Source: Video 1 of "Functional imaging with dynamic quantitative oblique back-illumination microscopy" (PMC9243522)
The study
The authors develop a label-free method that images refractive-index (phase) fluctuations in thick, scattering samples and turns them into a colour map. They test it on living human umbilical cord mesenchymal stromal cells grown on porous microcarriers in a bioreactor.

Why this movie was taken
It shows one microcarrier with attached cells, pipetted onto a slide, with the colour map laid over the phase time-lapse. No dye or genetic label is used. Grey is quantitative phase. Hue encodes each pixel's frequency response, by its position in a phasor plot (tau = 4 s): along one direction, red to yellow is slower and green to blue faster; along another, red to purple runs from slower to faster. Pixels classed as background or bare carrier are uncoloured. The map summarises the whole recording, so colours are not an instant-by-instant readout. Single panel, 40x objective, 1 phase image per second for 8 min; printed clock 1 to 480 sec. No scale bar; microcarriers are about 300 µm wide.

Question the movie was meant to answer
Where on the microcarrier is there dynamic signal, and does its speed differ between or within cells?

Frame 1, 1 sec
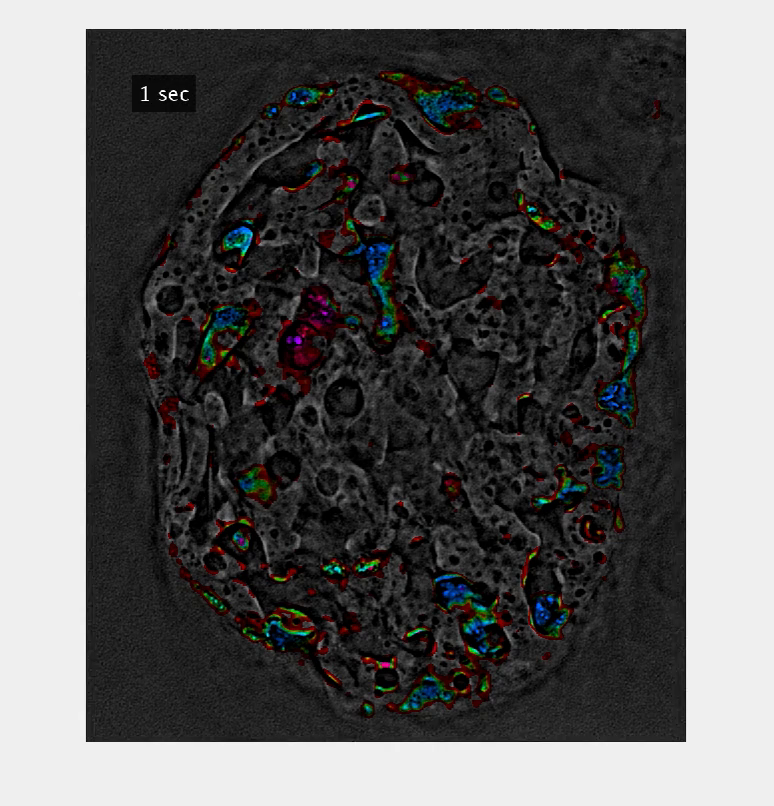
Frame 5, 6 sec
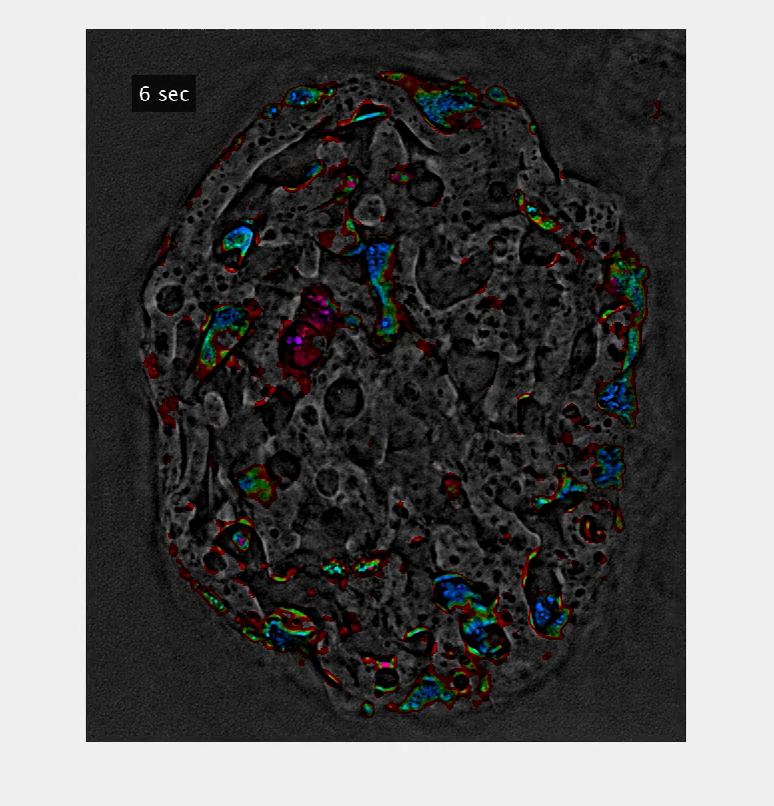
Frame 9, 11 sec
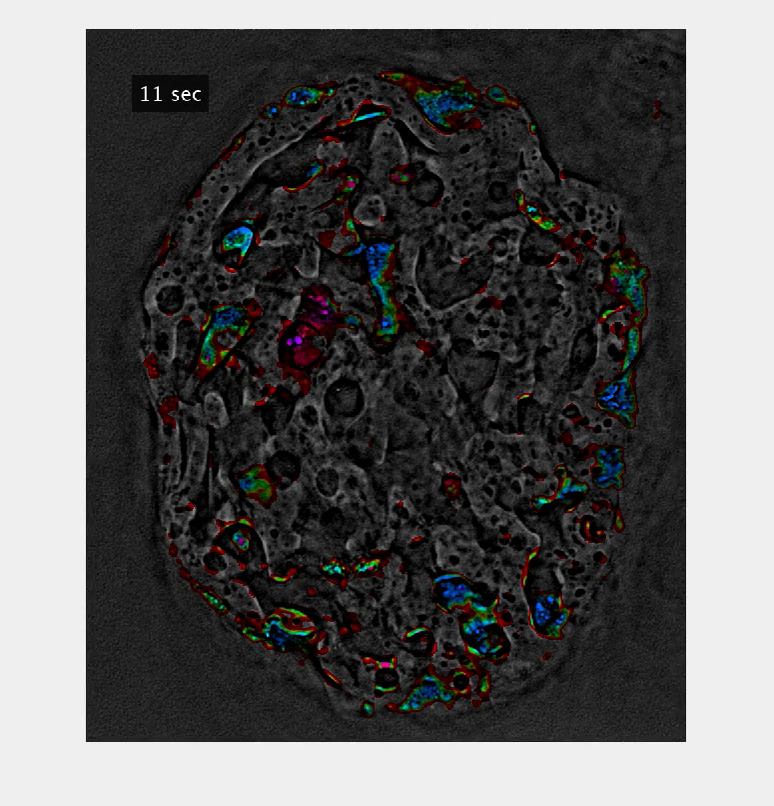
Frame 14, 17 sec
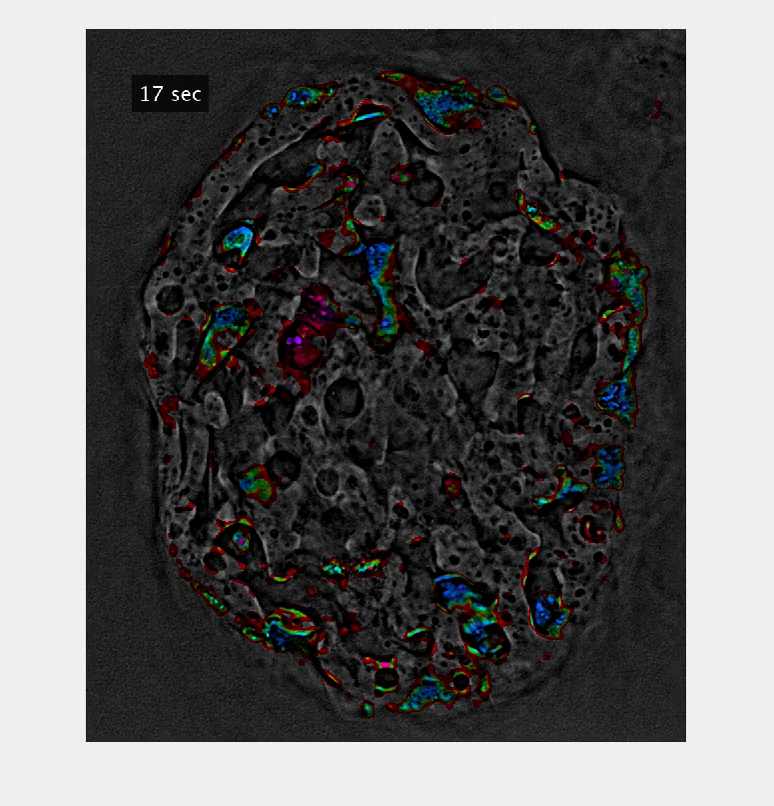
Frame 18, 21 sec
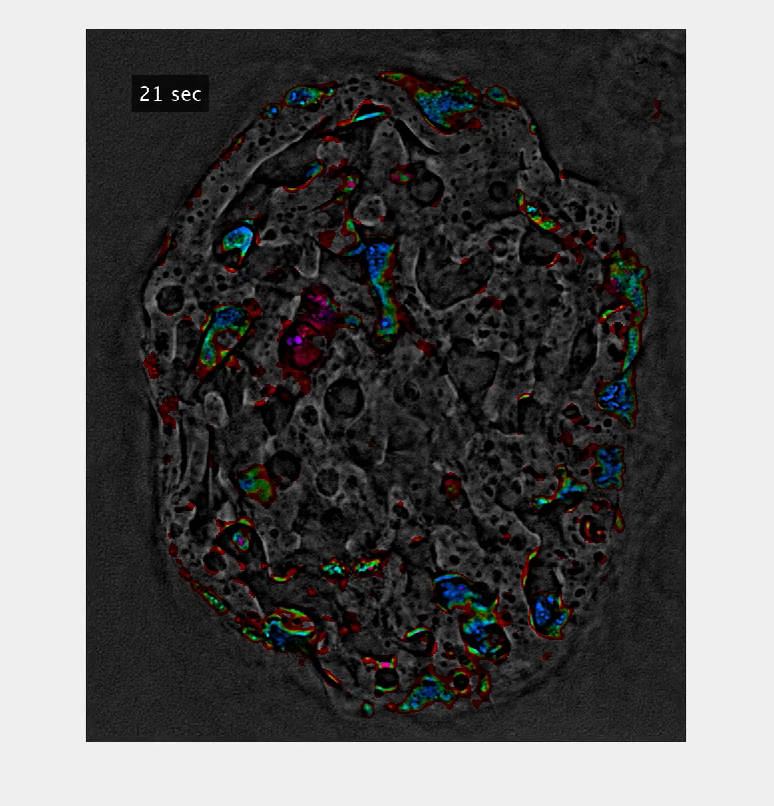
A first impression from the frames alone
One body falls on the second frequency axis and renews its phase pattern within tens of seconds, while spread cells keep diverging for minutes. Seen: nearly all of this body is classified on the second axis, whereas neighbouring cells of similar size lie on the first. In the phase (earlier notes) its pattern changes about as much in 20 s as in 80 s, but spread-cell interiors differ more the longer the wait. Inference: these may be different kinds of motion, not one kind at two speeds. Contents relaxing back to fixed positions would give a bounded response, and slow cytoskeletal remodelling an unbounded one. If so, position off the main phasor trend could report confinement in a rounded, softened or dying cell without a label. The background does not say what the second axis means physically.

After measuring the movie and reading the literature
One rounded cell jiggles in place, others remodel
In a label-free movie of stem cells on a carrier bead, one rounded body fluctuates quickly about a lasting pattern, while 27 of the 28 other moving patches keep drifting further from where they started; the cause was not tested.

Three tests this claim needs could not be run: a viability dye, raw phase data and an independent carrier. What follows concerns one body on one carrier, from compressed display values.

What is seen. The rounded, two-lobed body left of centre does behave differently from the spread cells, though not quite as first described. Its phase image changes early and then bends over (mean squared change 404, 552, 619 at 20, 80, 237 s), while blue, spread areas keep climbing (103, 301, 930) and bare carrier stays at 65 to 71. Of 29 coloured objects, it reaches the largest share of its change by 20 s, 0.58; one small, half-pink patch reaches 0.42 and the other 27 reach 0.05 to 0.28. Hue is computed from the spectrum, so colour-based choice is partly circular, but maps that ignore colour agree.

What went against it. The body does not renew its pattern: fine structure is still correlated at 0.84 after six minutes. It has no true plateau, and growth is near logarithmic. The contrast first quoted, 20 s against 80 s, separates it poorly, 1.37 against 1.40 to 1.49 in five other objects. More than half its coloured pixels are the shared red. Its amplitude fell between halves of the movie. At 8 Hz it is again pink and rises from the shortest lags, but two of 22 non-pink objects match its early share.

What it may mean. A flattening pixel curve could come from free mixing, so positions were tracked. Displacement levels off in 4 of 15 bright features in the body and in none of 59 in blue areas. Two granules keep a spacing of 8.55 +/- 0.36 px for eight minutes, although one creeps in the second half. I infer caged motion as a main part of the body's signal, at 0.55, because most of its features still spread slowly. Whether the cell is softened, dying or simply active is untested.

Against the paper. All four figures were opened. The authors report this second population as a unique, potentially more metabolically active cell type, and Fig. 3d already plots its flatter low-frequency spectrum. They do not test confinement. At 8 Hz, five of ten pink objects nearly level off, against one of 22 non-pink, so the second branch need not mean metabolism, but the other five still rise. Elsewhere, dye-marked dying cells look faster in dynamic OCT, and spectral shape is used to separate kinds of motion. This is one new example of a known kind.

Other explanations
1. One kind of motion at two speeds (about 0.2). For: free mixing also flattens a pixel curve, and 11 of 15 body features keep spreading. Against: the pattern persists to 0.84 and the curve shapes differ.
2. Authors' reading, a distinct and more metabolically active cell (about 0.3; can coexist with bounded motion). For: high amplitude at short lags. Against: no metabolic or viability test; in Video 2, 9 pink objects besides the body are small patches, some in pores, so the colour does not need a whole active cell.
3. Passive Brownian motion in a swollen or dying cell (about 0.35; a subset of the best explanation). For: bounded granules; 5 of 10 pink objects in Video 2 nearly level (D30/D8 at most 1.22) against 1 of 22 non-pink. Against: the other 5 pink objects, the body included, still rise (1.32-1.55); no dye or fixation; active motion in a cage looks the same.
4. Display, codec or focus artefact (about 0.05). Against: carrier and background are flat, static features move under 0.2 px2. Colour alters display noise, so amplitudes are not comparable across colours.
5. Circularity: hue is computed from the spectrum. The colour-blind maps and tracking avoid it; the per-object counts, drawn from the colour map, do not fully.

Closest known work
PMC9243522 (opened; source, nearest): same body and two populations, spectra plotted; reads them as higher activity, no confinement test. Left as new: position tracking, pattern persistence and lag curves for this one body.
PMC9187748 (opened, passages): dynamic full-field OCT of retinal pigment epithelium; propidium-iodide-labelled dying cells look faster, fully dead cells dark. Same: fast label-free dynamics mark cell state. Differs: has a dye; no bounded-versus-growing test.
PMC7429964 (opened, passages): dynamic OCT of retinal organoids; fast, intense cells possibly apoptotic; covariance said to depend on motion type. Differs: no confinement test in the passages read.
PMC12642996 (opened, passages): dynamic OCT guide; spectral spread separates directed from Brownian motion, and Lorentzian and power-law fits are compared. Same idea of motion type from spectral shape.
PMC10925023 (opened, passages): same method on root bacteria; says it cannot tell which processes are measured.
PMC6458150, PMC7514293 (search abstracts only): UV-exposed cells; ATP-depleted cells.

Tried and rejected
Peak-picking swapped granule identities; replaced by a fixed two-Gaussian fit. Subtracting the carrier curve as noise failed because coloured pixels have lower display noise; fits with a free offset used instead. A bright speck seen moving in a neighbouring pore could not be tracked and is not used. Phasor simulation: display data put the body at g 0.12, s 0.24, near the magenta region, but the simulated random walk missed the first branch and blue pixels gave no value, so it was not used. The fixed-window tracking in a check is a rough measure: drifting or neighbouring features can enter the window.

